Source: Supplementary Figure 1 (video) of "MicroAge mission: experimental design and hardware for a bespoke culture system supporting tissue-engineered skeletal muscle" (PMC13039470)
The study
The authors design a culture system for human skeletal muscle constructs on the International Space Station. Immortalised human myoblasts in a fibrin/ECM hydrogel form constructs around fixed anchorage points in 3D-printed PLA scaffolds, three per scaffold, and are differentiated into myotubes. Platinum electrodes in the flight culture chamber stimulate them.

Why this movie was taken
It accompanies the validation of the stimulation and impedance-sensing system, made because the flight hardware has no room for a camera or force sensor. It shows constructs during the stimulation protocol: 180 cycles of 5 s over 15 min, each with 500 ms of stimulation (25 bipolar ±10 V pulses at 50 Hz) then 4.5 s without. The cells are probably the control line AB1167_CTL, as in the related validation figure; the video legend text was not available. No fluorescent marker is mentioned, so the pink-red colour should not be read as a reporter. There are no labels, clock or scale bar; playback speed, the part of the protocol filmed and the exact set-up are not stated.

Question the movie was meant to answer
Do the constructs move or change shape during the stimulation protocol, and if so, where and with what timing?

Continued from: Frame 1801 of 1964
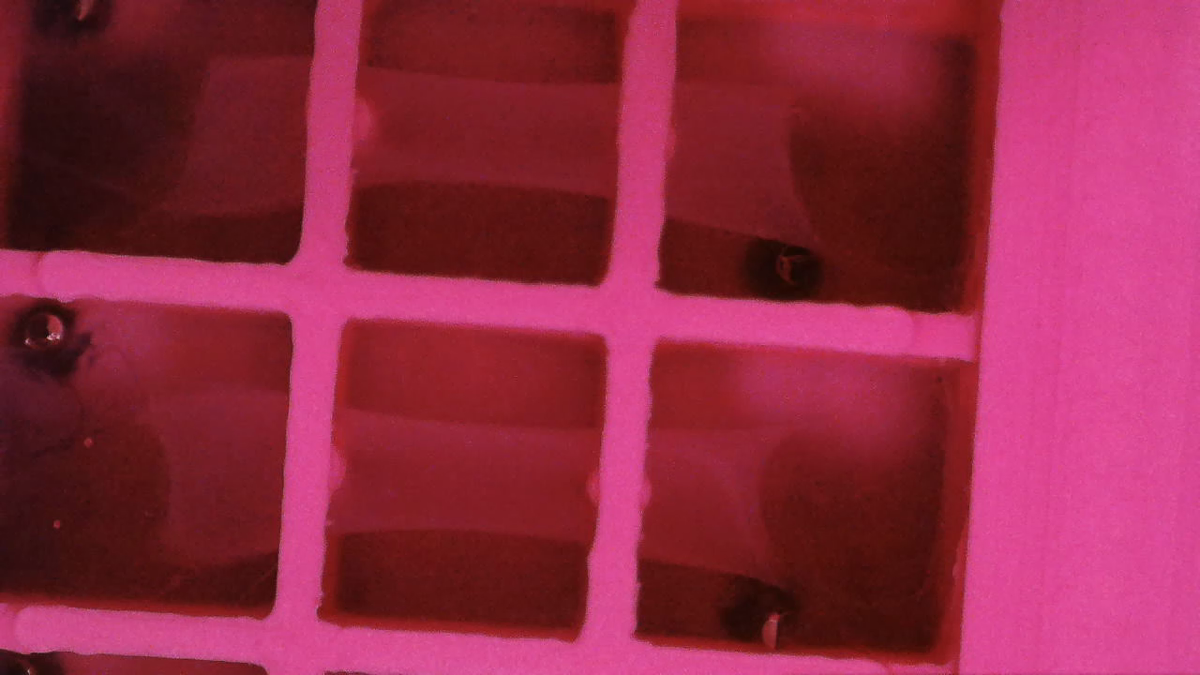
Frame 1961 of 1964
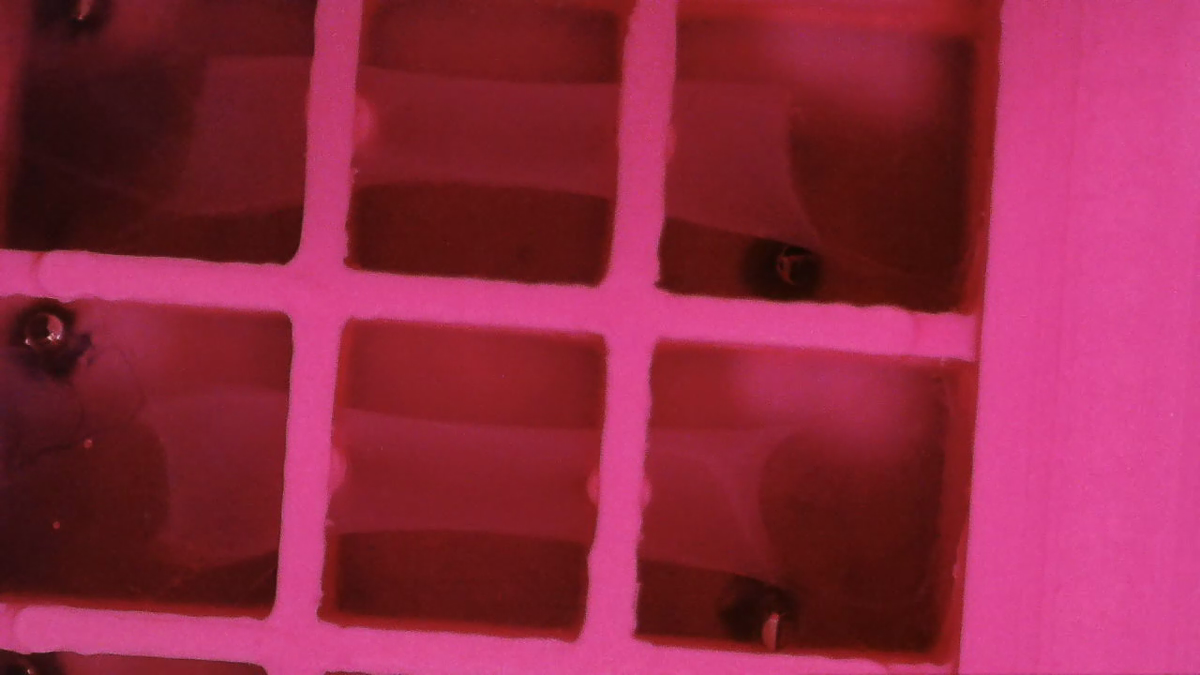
The muscle contracts once more, beginning near frame 1812, and has relaxed again when the movie ends. All four ends are almost fully drawn in at frame 1828, 34–51% of the shortening remains at 1854, and frame 1961 finds the constructs at rest just as a fourteenth pull would be due. Thirteen pulls have now followed one another at 149.2 frames, which is 5 s at 29.8 frames per second, with none skipped and none added.

Shortening is largest at the lightly held flaps, while the anchored middle segments bulge by only about 1–3% and probably hold force nearly isometrically.

Resting length ends about 1% shorter than it began in both constructs. Because the contracted length is unchanged to within about 0.2%, the stroke has fallen by roughly a third, from about 2.7% to 1.8% of end-to-end length in the upper construct and from 2.5% to 1.7% in the lower. The slip is fastest in the first cycles and then slows, as a viscoelastic gel settling under repeated load would do, though raised baseline tension in the cells could contribute. No abrupt slippage at the anchors appears. Whether peak force is maintained remains unmeasured.

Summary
Human myotubes in a compacted fibrin/ECM gel work as one small muscle. Field pulses should depolarise them, release calcium and drive cross-bridge cycling, although only movement is visible here. Both constructs contract 13 times, beginning near frames 21, 170, 319, 469, 618, 768, 917, 1066, 1214, 1364, 1513, 1662 and 1812. In each pull all four free ends beyond the crossbars are drawn inward together, while the anchored middle segments bulge slightly, by about 3% of their width in the upper construct and 1% in the lower. No cycle is skipped and no extra twitch larger than about a tenth of a pull shows in either construct. The ends peak after 20–24 frames and relax along a roughly exponential course. The return is not quite complete: resting length shortens by about 1% over the movie, fastest at first, while the fully contracted length stays the same. The gel probably settles under repeated strain, or the cells' baseline tension rises.

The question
Yes, the constructs move and change shape, with a clear rhythm. The muscle shortens along its long axis by about 2.7% (upper) and 2.5% (lower) of end-to-end length in the first pull (compare frames 17 and 41), and by 1.8% and 1.7% in the last (1805 and 1829). Movement is greatest at the free edges and fades toward the crossbars, which fits anchoring there. Pulls come every 149.2 frames, which is 5 s if playback is near 29.8 frames per second, and start together in both constructs to within about two frames. This matches the protocol and makes spontaneous twitching unlikely, but neither playback speed nor the electrical pulse is shown. Force and electrode current are not visible, so the movie answers only partly how well stimulation works.

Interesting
1. The pull outlasts the train mainly because relaxation is slow. Shortening climbs for 20–24 frames, about 0.7–0.8 s at 30 frames per second, close to the 500 ms of pulses, but lasts 30–47 frames at half height. Relaxation speeds up over the first few cycles, its time constant falling from about 23–28 frames to 15–20. I am fairly sure of the timing, not the cause; slow calcium clearance or a viscous gel would both slow the return, and human myobundles are known to be about twofold slower than adult muscle [PMC4337710]. Imaging calcium with edge position, with and without SERCA inhibition, would separate them.

2. The stroke falls by about a third, yet the muscle shortens to the same final length each time. The loss comes from the resting length creeping inward, so a smaller movement need not mean a weaker muscle. The upper middle segment's bulge also falls from about 3.3% to 2.5%, so some fatigue remains possible; another immortalised human construct lost some force within a minute of trains every 5 s [PMC12109395]. I am sure of the creep and unsure of force. Edge tracking across all 180 cycles beside a force sensor, then a long rest to see whether length returns, would test it.

3. The flaps shorten visibly while the anchored middle mostly bulges. Cells in the flaps may be less loaded, and so mature or align differently, although faint strands from the flap corners may still tether them. The movement is clear; the consequence is a guess. Staining sarcomeres and myotube orientation in both regions would test it.

